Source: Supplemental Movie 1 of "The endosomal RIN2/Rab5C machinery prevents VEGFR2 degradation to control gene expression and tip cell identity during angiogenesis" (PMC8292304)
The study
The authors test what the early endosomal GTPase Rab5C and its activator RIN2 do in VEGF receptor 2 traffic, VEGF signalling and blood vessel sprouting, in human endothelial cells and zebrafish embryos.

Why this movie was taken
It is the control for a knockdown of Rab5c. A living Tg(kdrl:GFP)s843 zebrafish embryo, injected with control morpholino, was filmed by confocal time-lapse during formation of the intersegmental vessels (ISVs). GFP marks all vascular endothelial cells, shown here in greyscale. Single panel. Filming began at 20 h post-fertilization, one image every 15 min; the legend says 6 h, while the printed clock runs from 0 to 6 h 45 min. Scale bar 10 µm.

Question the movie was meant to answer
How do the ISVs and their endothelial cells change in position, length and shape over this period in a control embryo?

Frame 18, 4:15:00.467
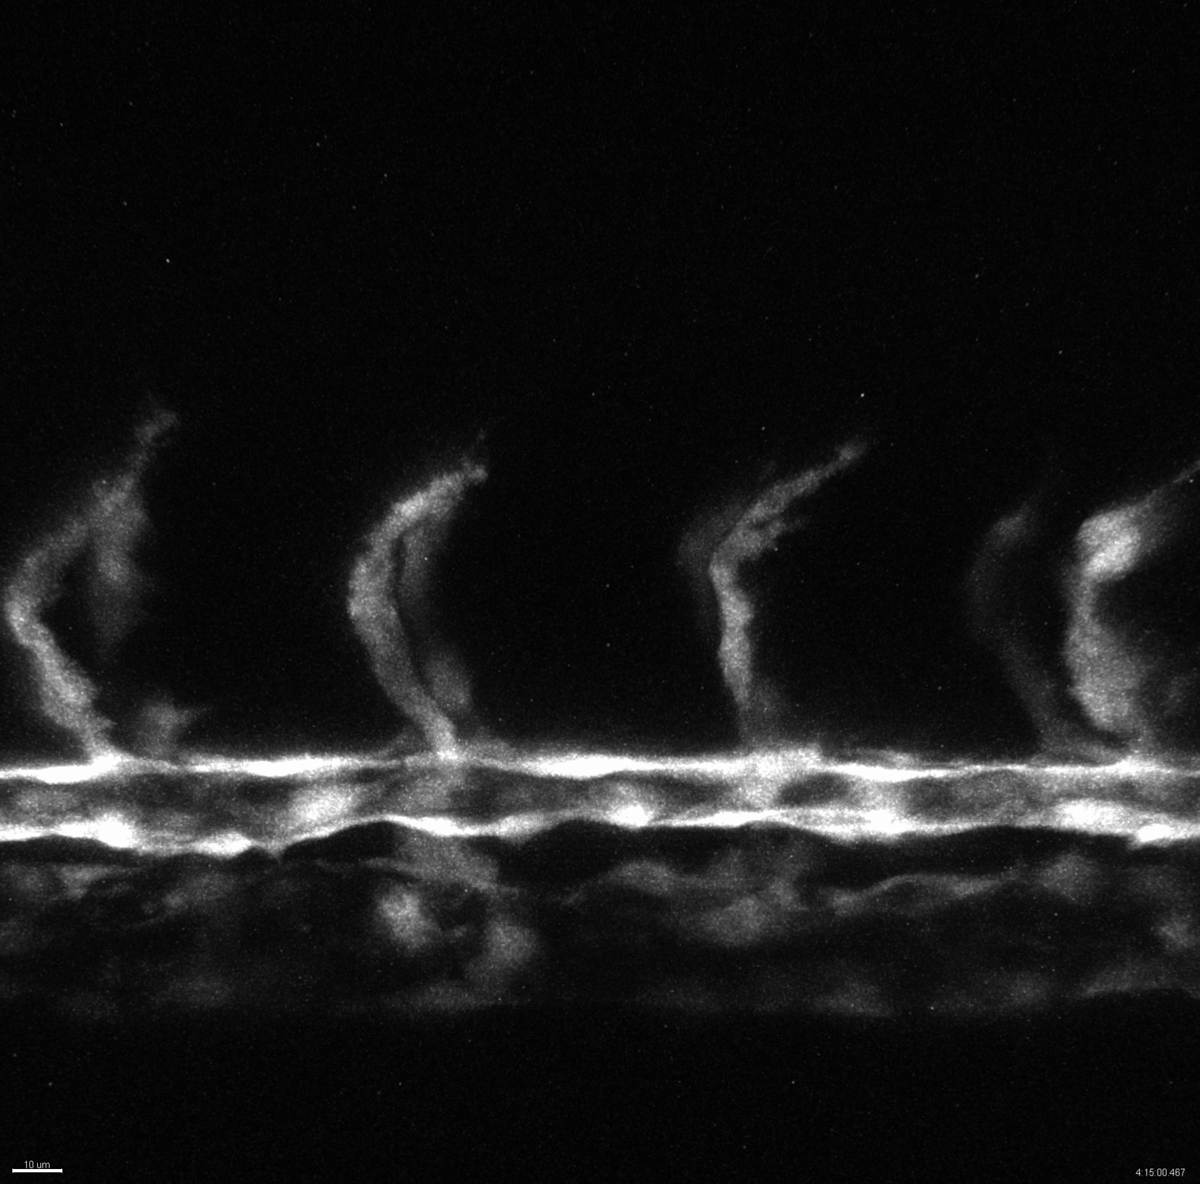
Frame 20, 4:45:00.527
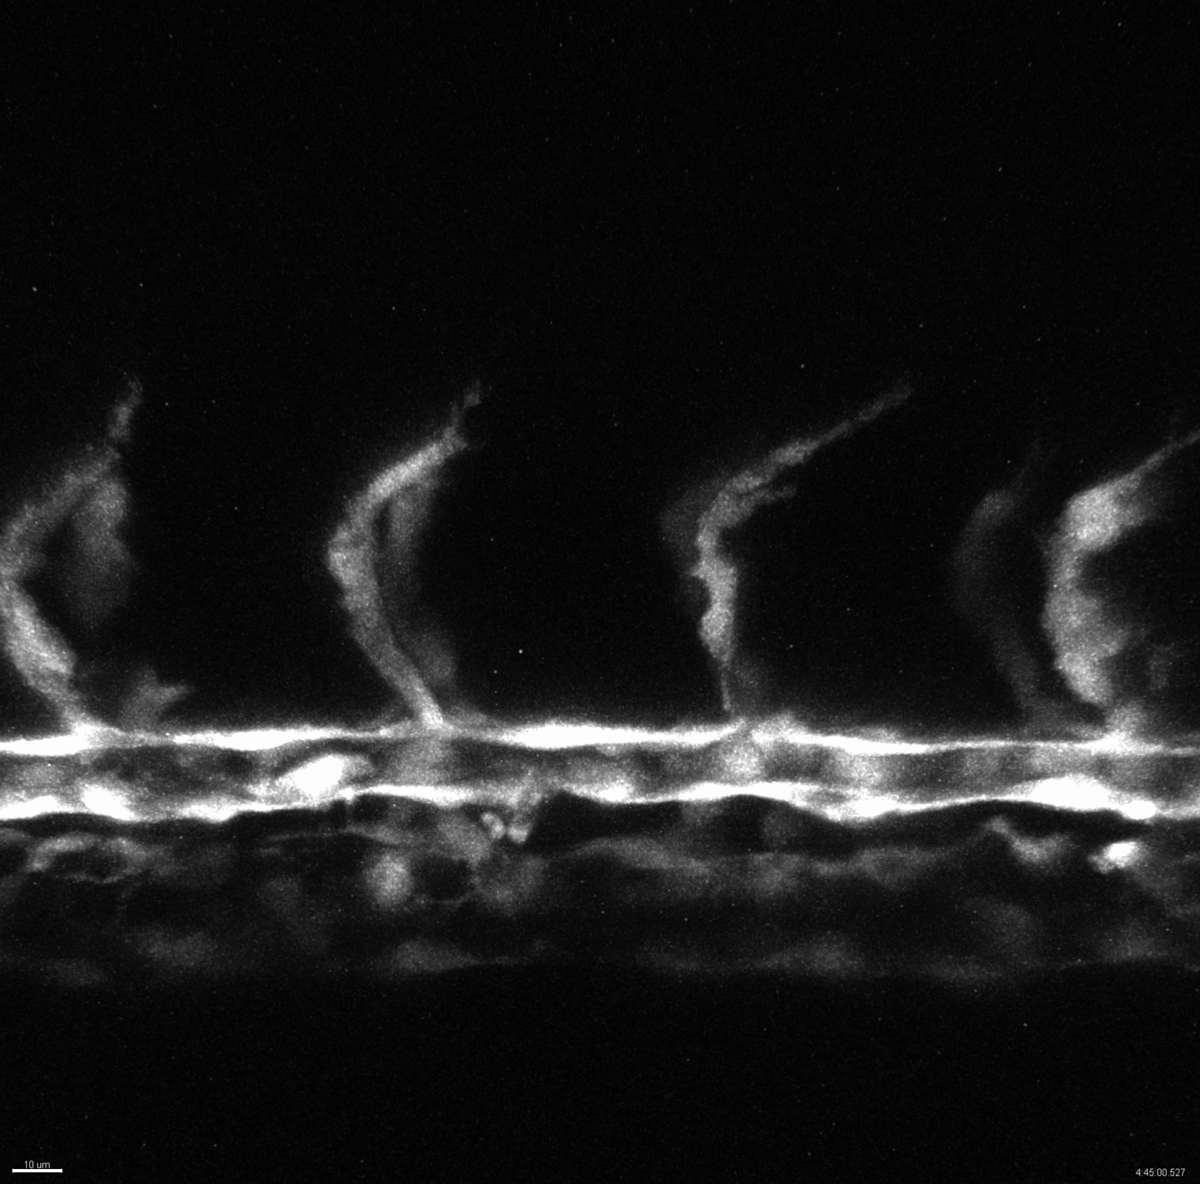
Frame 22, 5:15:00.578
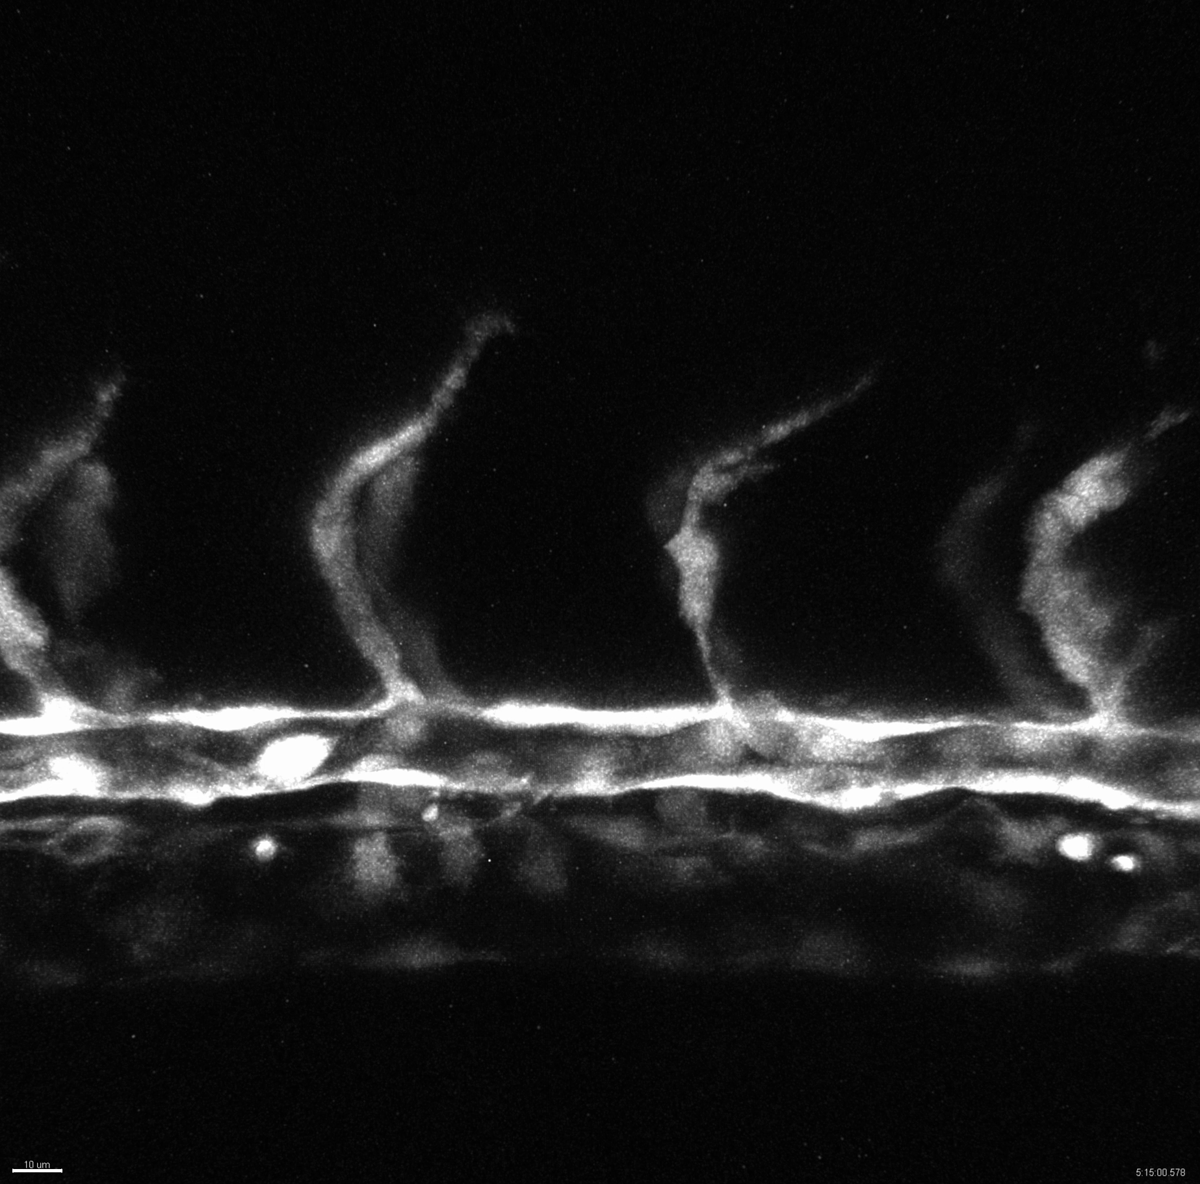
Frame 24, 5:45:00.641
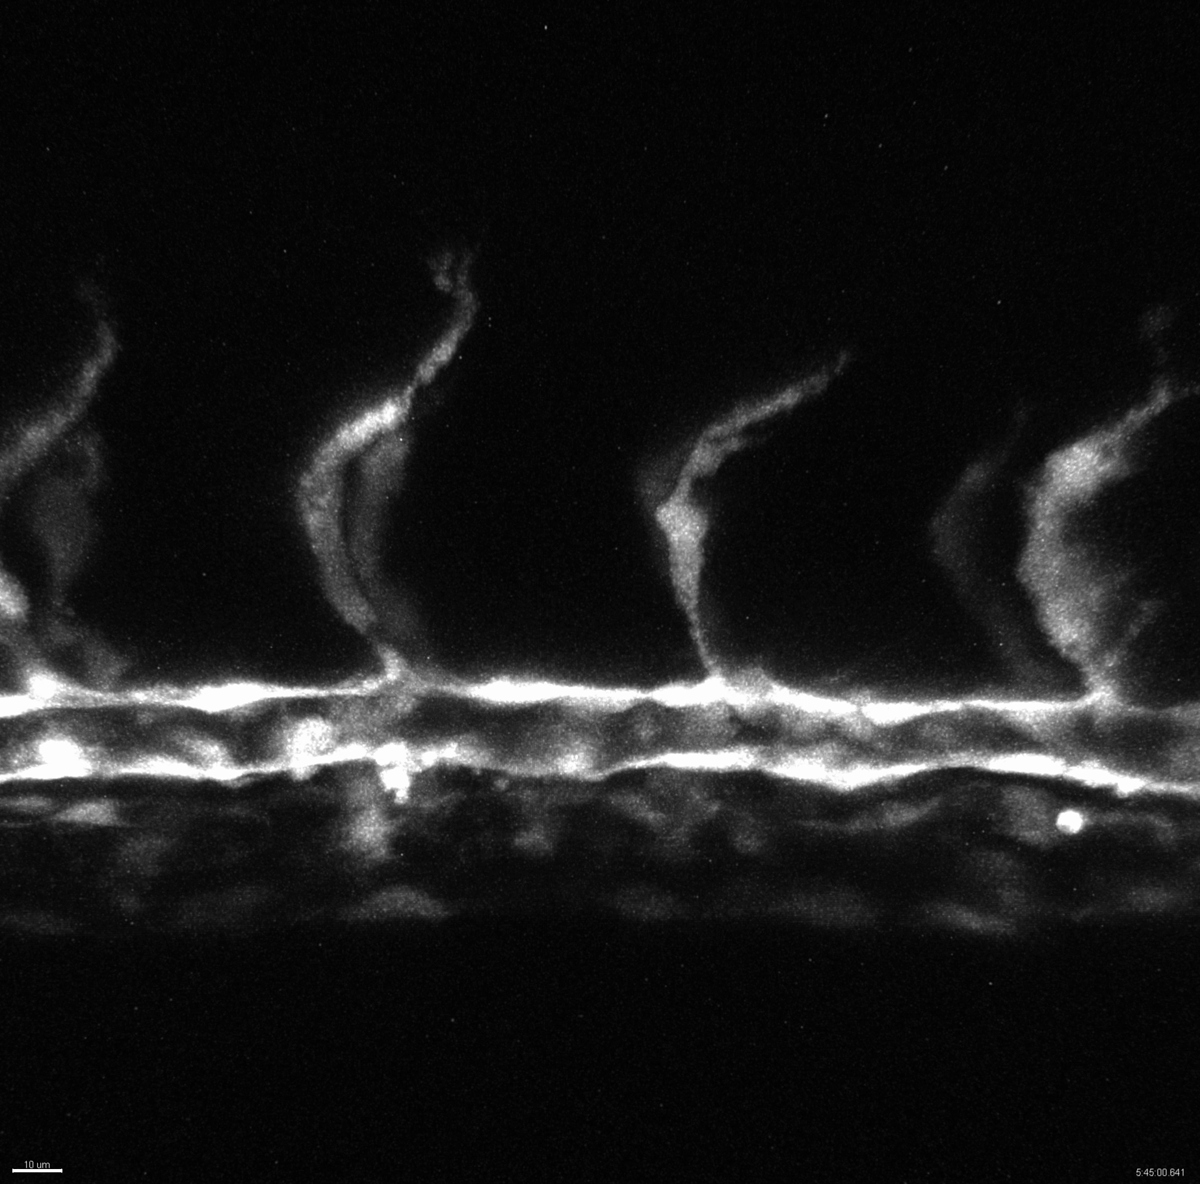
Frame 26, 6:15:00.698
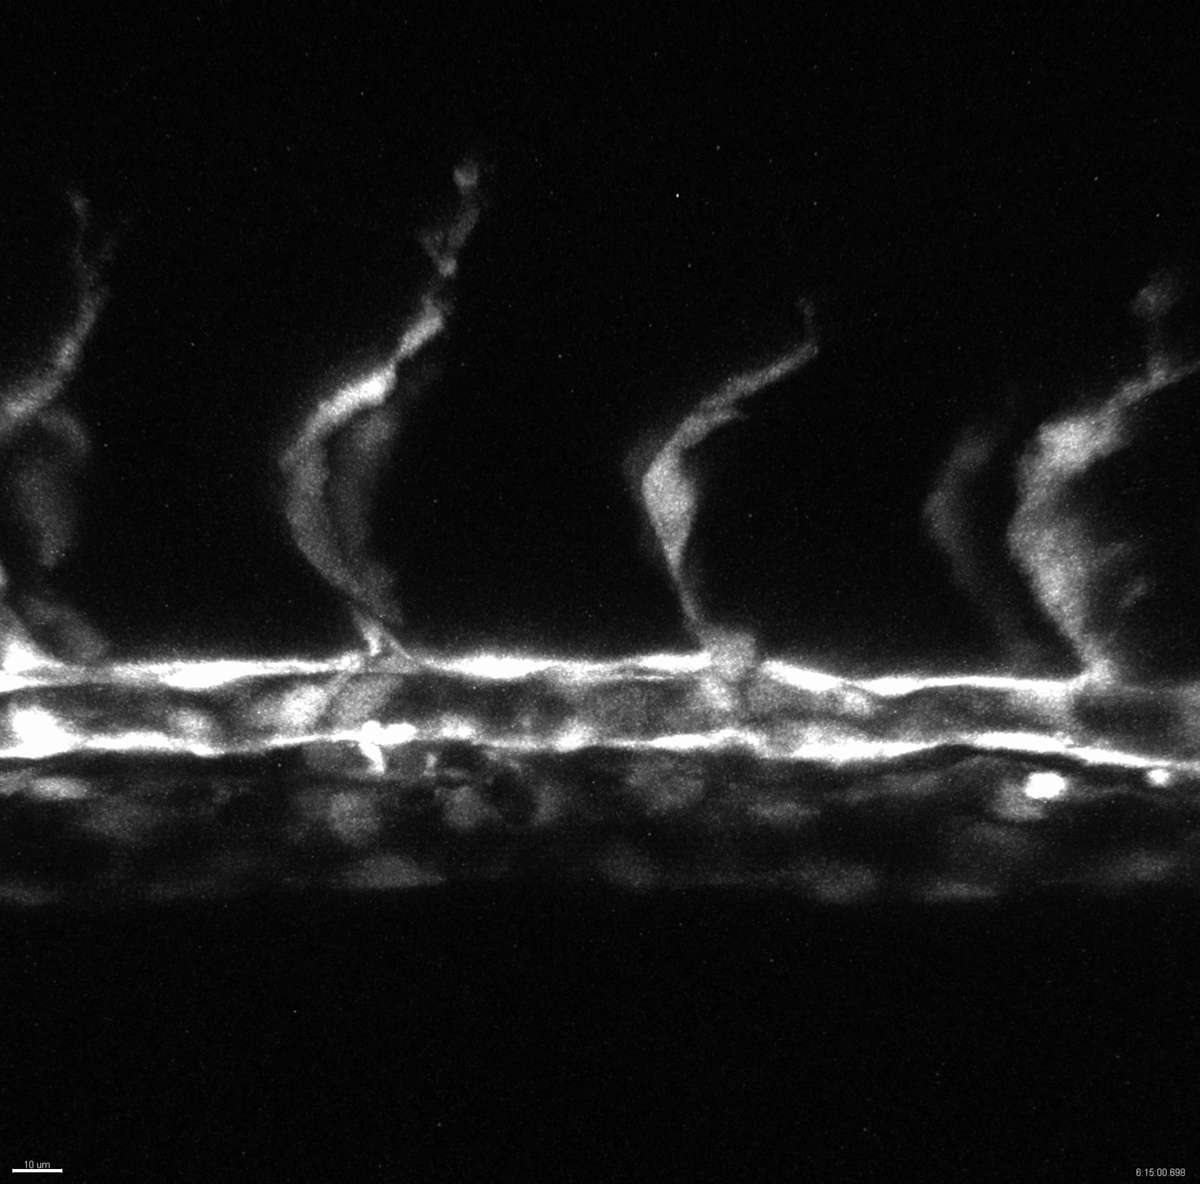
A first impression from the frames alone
A second turning level: sprouts pause, fork or kink at the same height before running dorsally. Sprouts reach this level at different times but behave alike there. The second tip forks there around frames 19-20 and then runs dorsally on one branch. The third arrives at about frame 20, makes almost no net height gain until frame 24, then turns sharply dorsal with a new thin process. The first turns upright and even slips back around frames 19-22 before running. In frame 28 the upper kinks of these sprouts line up at about the same distance from the aorta although their tips differ in height. The notes treat the lower bend as the only landmark. A shared level suggests a second tissue boundary or change of guidance cue, perhaps where the sprout passes from notochord level to neural tube level; that identity is a guess.

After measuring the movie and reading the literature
Vessel sprouts hesitate midway, then some turn upright
In one control zebrafish embryo all four trunk vessel sprouts grew slowly for about three hours around mid-height, and two of the four then turned sharply upright 57 to 64 µm above the aorta, but a single shared turning level was not shown.

Growing intersegmental vessels climb from the aorta to the back of the embryo, past notochord, muscle and neural tube. The first reader proposed that, above the known lower bend, sprouts share a second level at 60-70 µm where they pause, fork or kink. A shared level was not shown. In the last frame the fitted breaks are 76, 77, 61 and 64 µm, no tighter than chance (P=0.31, four sprouts), and the break height stays fixed in only one of four; in the others it rises as the sprout grows. The tests that could name a boundary or a cue need tissue labels, depth and more embryos, and cannot be run here.

What is seen? Heights are taken from the aortic roof because the embryo drifts dorsally by about 34 µm after frame 14. The third sprout behaves as described: its tip stays at 66-69 µm for about 1.5 h, then a thin process leaves the slanted segment at 61 µm and runs straight up. A fourth sprout at the right edge, not listed by the reader, does likewise at 57-64 µm, leaving a caudal branch. So two of four sprouts turn sharply, by a new process.

The other two fit less well. The first slips back from 73 to 64 µm and turns near 66 µm, but is dim and leaves the field. The second forks at 56-57 µm, does not pause at 60-70 µm, and ends with a gentle bend at 69-77 µm.

All four share an earlier, lower slow phase: over frames 1-14 the tips rise only 2-3 µm/h, from 47-50 to 54-61 µm. Three of four then accelerate together as drift begins, so a whole-embryo change or rolling may contribute. In the Rab5c-knockdown movie, two of three sprouts could be traced and stop at 46-58 µm; this overlaps the slow phase and lies mostly below the upper kink, so it does not support a second level. One sprout in the control Lifeact movie forks at roughly 60 µm, by eye in a tilted view.

The best reading is ordinary two-stage growth. Cause is untested.

The source paper shows stills of this movie as control in Fig S6A and scores 'half' vessels at the horizontal myoseptum, without a pause or turn in controls in the passages read. The nearest paper opened, PMC8412281, reports lead-cell division at the myoseptum and a mild slowing at 26-27 hpf. What remains new is a sharp turn in two sprouts of one embryo.

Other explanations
1) Same mid-trunk checkpoint as the known horizontal-myoseptum arrest, no separate second level (about 45%, overlaps with the best explanation). For: the paper's 'half' vessels stop at the horizontal myoseptum; morphant plateau 46-58 µm overlaps the control slow phase 47-61 µm. Against: the anterior elbow, mostly 36-43 µm (coarse path), lies below the 57-64 µm kink in sprouts 3 and 4.
2) Projection of a smooth path on a curved somite boundary, or rolling (about 25%). For: drift starts at f14, as 3 of 4 sprouts speed up together; break heights shift with time. Against: sprout 3's tip height is flat for about 1.5 h during the drift while sprout 2 climbs, and in sprouts 3 and 4 the dorsal process appears de novo. No z data, so not excluded for sprouts 1 and 2.
3) Cell-intrinsic pause such as tip-cell division or retraction (about 15%). For: sprout 1 slips back; division at the myoseptum is published. Against: no nuclear label, untested.
4) Vertical process belongs to the contralateral vessel (about 10%). For: dim opposite-side vessels overlap, and sprout 4's process is detached from the branch in f22. Against: continuous in sprout 3 and in sprout 4 at f23-27.

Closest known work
Nearest: PMC8412281 (opened; Sema3fb, PLoS Genet 2021). Same: stereotyped ISV growth, lead angioblast typically divides at the horizontal myoseptum and one daughter goes on dorsally; wild-type speed 0.21 µm/min at 25-26 hpf, 0.15 at 26-27, 0.19 at 27-28. Differs: no turning level above the myoseptum, no heading. Left as new: only the sharp turn by a new process in 2 of 4 sprouts.
PMC6499541 (opened; GIPC/Plexind1). Same: chevron path; truncations scored against the myoseptum and halfway from it to the DLAV. Differs: no pauses or turns in time.
PMC9021825 (opened; Sema6D). Same: on knockdown ISVs grow halfway then turn, or fail to cross the myoseptum. Differs: knockdown misrouting.
PMC5234075 (opened; neuronal sFlt1/Vegfaa). Same: dorsal ISV touches the neural tube. Differs: ectopic venous sprouts after 2.5 dpf; primary arteries normal in flt1 mutants, which weakens sFlt1 as the cue.
PMC5785718 (opened; Lamc3): laminin gamma-3 at the myoseptum; vessel pausing not found in the passages read.
PMC11855996 (opened): pectoral fin vessels, not relevant.

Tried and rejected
Bright threshold (50) tip tracking is unusable for sprouts 1 and 2, and threshold 35 for sprout 1 in many frames. Local curvature on traced paths was quantised by the pathfinder and replaced by a two-line fit. The two-line fit is itself unreliable for sprout 1 in f25-28 and for sprout 3 before f26 (residual ratios 0.27-0.62 in f20-25). Alignment against random breaks was not significant. The morphant trace fails in many frames (7-27 µm) and after about f33 as focus is lost; sprout C gave a plausible value (51-52 µm) in two frames only. Searches found no published pause or turn at the notochord/neural tube level; they cover open-access titles and abstracts only. The search is therefore weak evidence of novelty.

